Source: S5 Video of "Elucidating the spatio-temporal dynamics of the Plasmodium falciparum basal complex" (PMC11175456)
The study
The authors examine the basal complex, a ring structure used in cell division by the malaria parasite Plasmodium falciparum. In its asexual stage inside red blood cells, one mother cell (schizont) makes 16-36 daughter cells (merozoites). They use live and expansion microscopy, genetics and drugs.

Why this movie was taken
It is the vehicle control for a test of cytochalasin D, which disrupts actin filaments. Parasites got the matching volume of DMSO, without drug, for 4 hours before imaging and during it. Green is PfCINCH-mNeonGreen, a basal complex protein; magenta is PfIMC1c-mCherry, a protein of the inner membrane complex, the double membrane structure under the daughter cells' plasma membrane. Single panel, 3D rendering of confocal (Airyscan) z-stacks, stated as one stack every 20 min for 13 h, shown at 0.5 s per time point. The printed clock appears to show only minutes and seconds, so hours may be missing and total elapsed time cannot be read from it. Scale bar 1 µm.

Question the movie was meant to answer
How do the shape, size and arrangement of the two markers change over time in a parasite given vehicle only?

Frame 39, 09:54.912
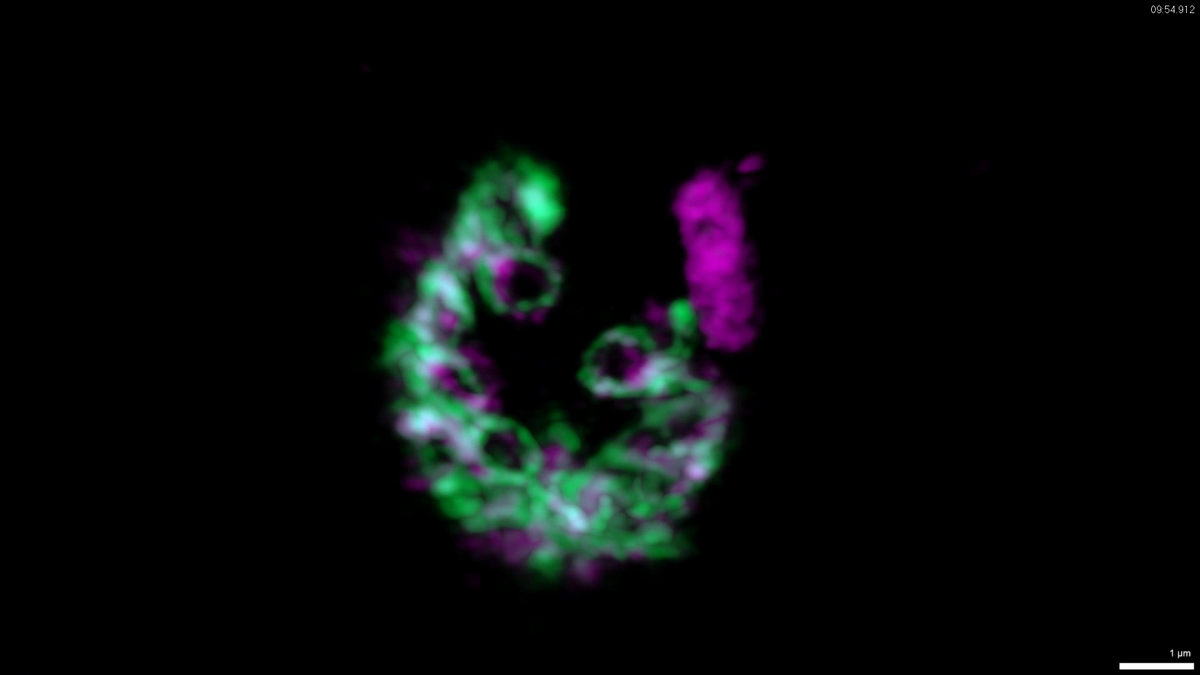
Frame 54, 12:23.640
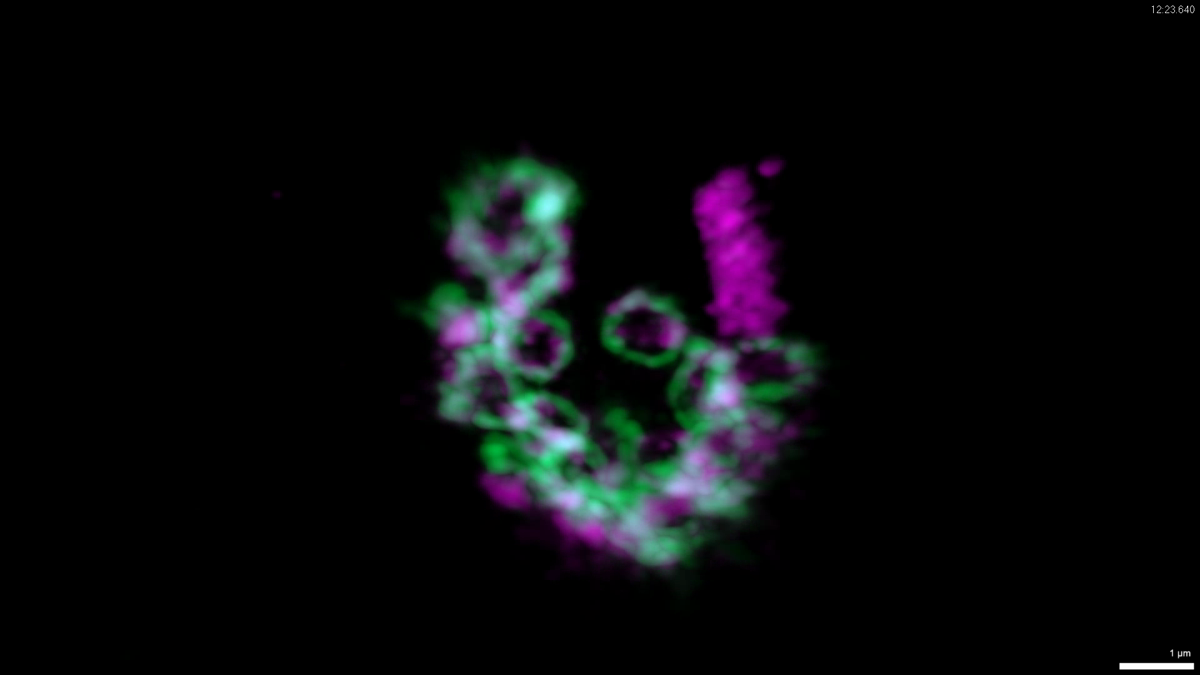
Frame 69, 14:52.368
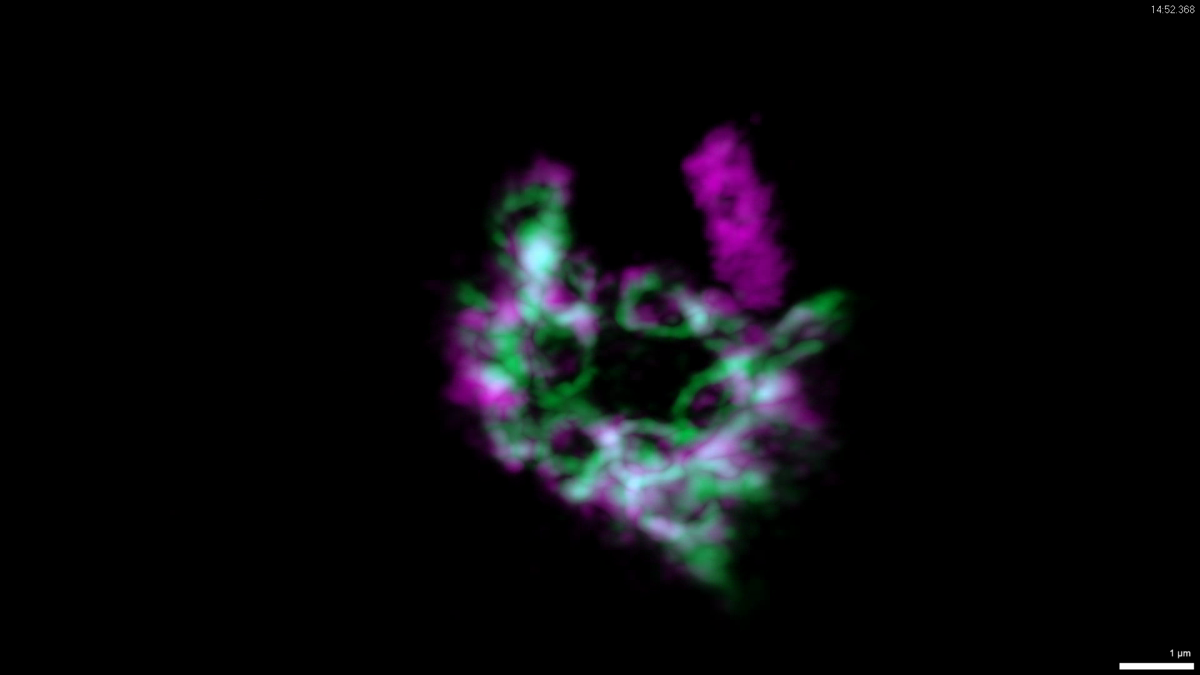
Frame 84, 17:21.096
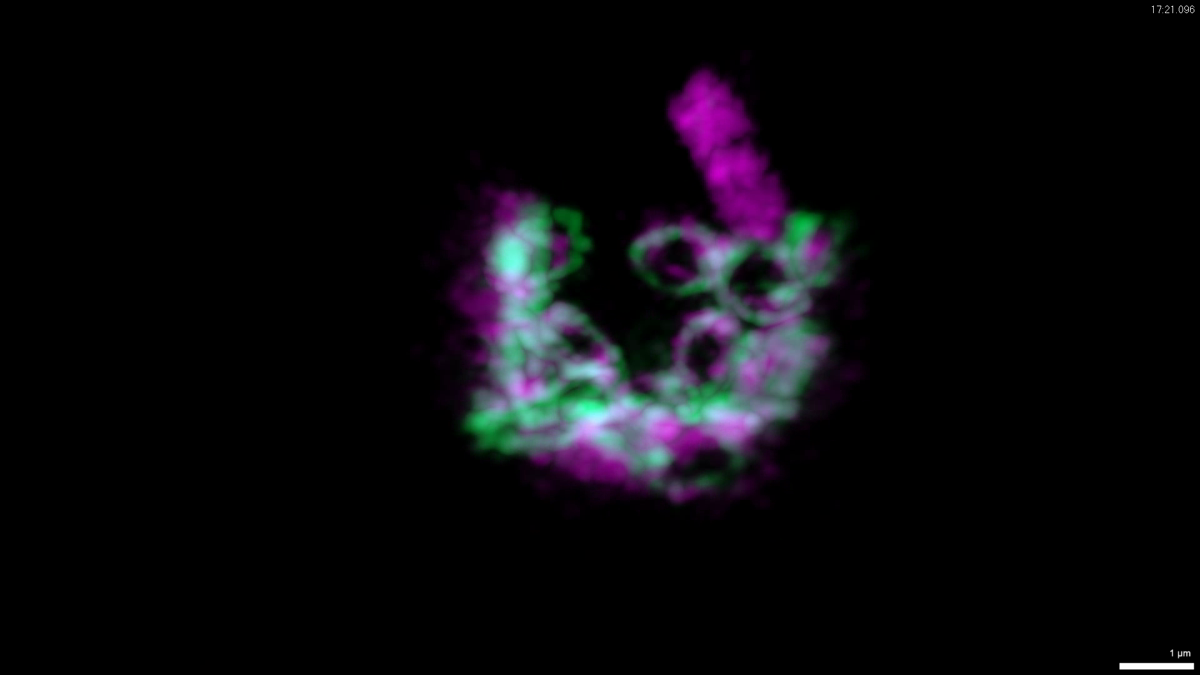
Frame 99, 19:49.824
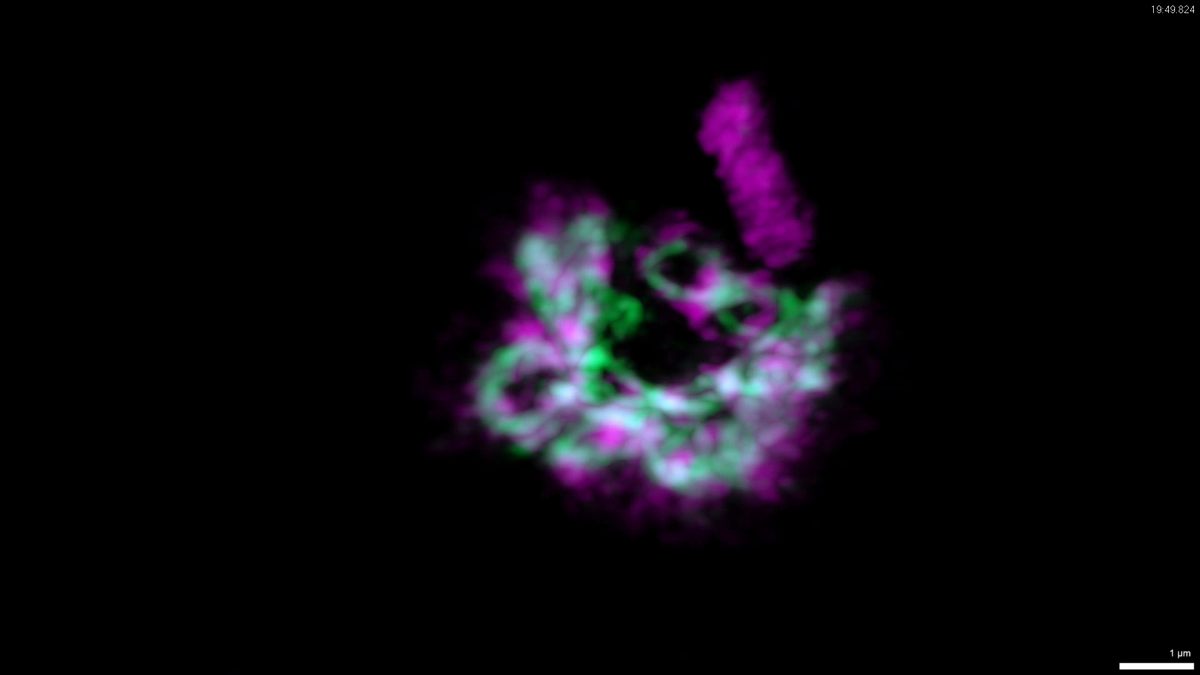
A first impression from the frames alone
The radial order of the two markers appears to invert: IMC1c lies inside the PfCINCH loop early and outside it later. Seen: at 09:54-12:23 the clearest rings have a PfCINCH rim with IMC1c patches inside it. By 17:21-19:49 both markers share much of the rim. At 27:16-32:13 PfCINCH tends to line the dark openings, while IMC1c is relatively enriched in the walls outside them, and at 32:13 a broad, IMC1c-rich loop encloses a smaller rim near the top. Inference: looking down a daughter, IMC1c inside the ring means the ring is wider than the labelled IMC behind it. IMC1c outside means the ring has become narrower than the merozoite body, so it has passed the widest point. This would show the switch from expansion to constriction before ring outlines clearly shrink, and needs no absolute diameter. The notes describe filled centres, shared rims and one nested loop separately, but not the inversion. Main doubts: some honeycomb openings may be gaps between rings, and IMC1c walls may belong to neighbours.

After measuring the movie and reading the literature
Inner-membrane label starts inside rings; flip unproven
In one malaria parasite, a membrane-scaffold protein lies inside some of the division rings early and shares their rims later, but the movie cannot show whether it then moves outside, so it cannot mark when the rings start to tighten.

The test that would settle this, radial profiles about true ring axes in raw stacks with bead registration, could not be run. What follows is from rendered projections of one schizont, with three other movies measured.

Each malaria daughter grows as a cup of inner membrane whose open rim is the basal complex. The first reader proposed that IMC1c, on the cup, starts inside the PfCINCH ring and ends outside it, marking the change from expansion to constriction.

The first half is seen in some rings. At frames 39 and 54, 4 of 6 hand-picked ring measurements are significantly inward; the four clear ones give -0.33 to -0.64, and rays facing empty background agree, so neighbours are not responsible. Cytochalasin D rings show it in 4 of 11, and the S9 and S10 files in 3 of 4 and 1 of 5 at their first measured frame. Against it, automatic detection that mixes rings with gaps finds little early bias.

The second half is neither confirmed nor excluded. Across 23 late openings the means are -0.02 to 0.00, with two outward and one inward. Dark-facing rays lean slightly outward, +0.07 to +0.11. Synthetic rings with diffuse red show that this measure hides, and is biased against, an outward offset of 0.1 um or less. What is measured is loss of the inside order. Rising red signal, saturation and shared walls would also give the impression of IMC1c outside.

The link to constriction is untested. Fitted diameters here do not fall clearly by frame 176. In the S10 file, which matches the BAPTA row of Fig 9A, the mean inside bias also fades, from -0.16 to -0.02, while the honeycomb stays open. This suggests fading need not require contraction, in one schizont. It fits cup walls filling with IMC1c, which is inference; inner red points outward in the early rings here, as for a cup seen obliquely, but not in S6 (0 of 6).

The paper's Fig 7A prints this cell with both states and no comment. An earlier P. falciparum study described a basal rim marker encircling early IMC rings, remaining at the rim while IMC proteins later cover the wall. Expansion followed by contraction is well documented. Only a live radial profile for this marker pair would be new.

I conclude that the early nesting is real in some rings and expected from cup geometry (80%). A flip before shrinkage is about 15% likely; a useful marker of constriction onset, 10%.

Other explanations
1. True outward inversion at the widest point. FOR: final dots sit on wider merozoites, so it must eventually occur (inference); 2 of 6 openings at f176 outward; dark-facing rays +0.07 to +0.11; S9 file f270 +0.08; the metric is biased against it. AGAINST: only 2 of 23 late openings outward, 1 inward; 0 of 13 in S10 f440-500. A flip within frames 144-188 before shrinkage: 15%.
2. Neighbouring daughters supply the outer IMC1c. FOR: shared honeycomb walls, few dark-facing rays late. AGAINST: cannot explain early inside order. 75% as a contributor to the late impression.
3. Some openings are gaps between rings. FOR: irregular shapes; the detector picked gaps. AGAINST: others are clear rings. Likely for some.
4. Channel misregistration. AGAINST: at f39 displacements on opposite sides of the schizont both point outward, which one lateral shift cannot give. No bead data, so untested directly. 5% for the early part.
5. Saturation and rising red signal. FOR: a check. 50% as a late contributor.

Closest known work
Nearest: PMC4760376 (opened), Pellicle formation in the malaria parasite, 2016: the P. falciparum rim marker BTP1 encircles small GAPM2 rings early, stays at the rim during expansion, and GAPM2/ALV5 later cover the whole IMC; ALV5's first ring is associated with but distinct from BTP1's. Same: nested order of rim and IMC markers, then axial separation. Differs: other rim marker, stages rather than a followed schizont, no radial profile. I recall that ALV5 is IMC1c (accession of IMC1c) but found no text confirming it. Left as new: only a live radial profile for the PfCINCH/IMC1c pair, a small refinement.
PMC10727503 (opened): PfCINCH expands, reaches maximum diameter, contracts while moving basally; no IMC1c in the passages.
PMC10317984 (opened): PfCINCH ring mean 0.96 um at 46 h, 0.13 um at 48 h; no IMC radial order.
PMC12465100 (opened): IMC1c localises to the IMC; no radial dynamics in passages read.
PMC4200347 (opened): alveolin recruitment order in P. berghei; no ring geometry found.
PMC8089483 (opened, no match).

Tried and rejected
Automatic ring detection: first run gave no output; later run mixed rings and gaps, so hand-seeded fits were preferred, although its weak early result counts against the claim. First fits of the S9/S10 files hit the radius limit and were discarded; refit with a fixed pixel scale, so their um sizes are not used. IMC1c peak offset: too noisy. The clean synthetic control looked sensitive, but the diffuse-red control showed outward offsets are unresolved and negatively biased, so the late null is not disproof. Frames within a time point are camera moves and were not counted as replicates. S7 was not measured and S8 not opened.

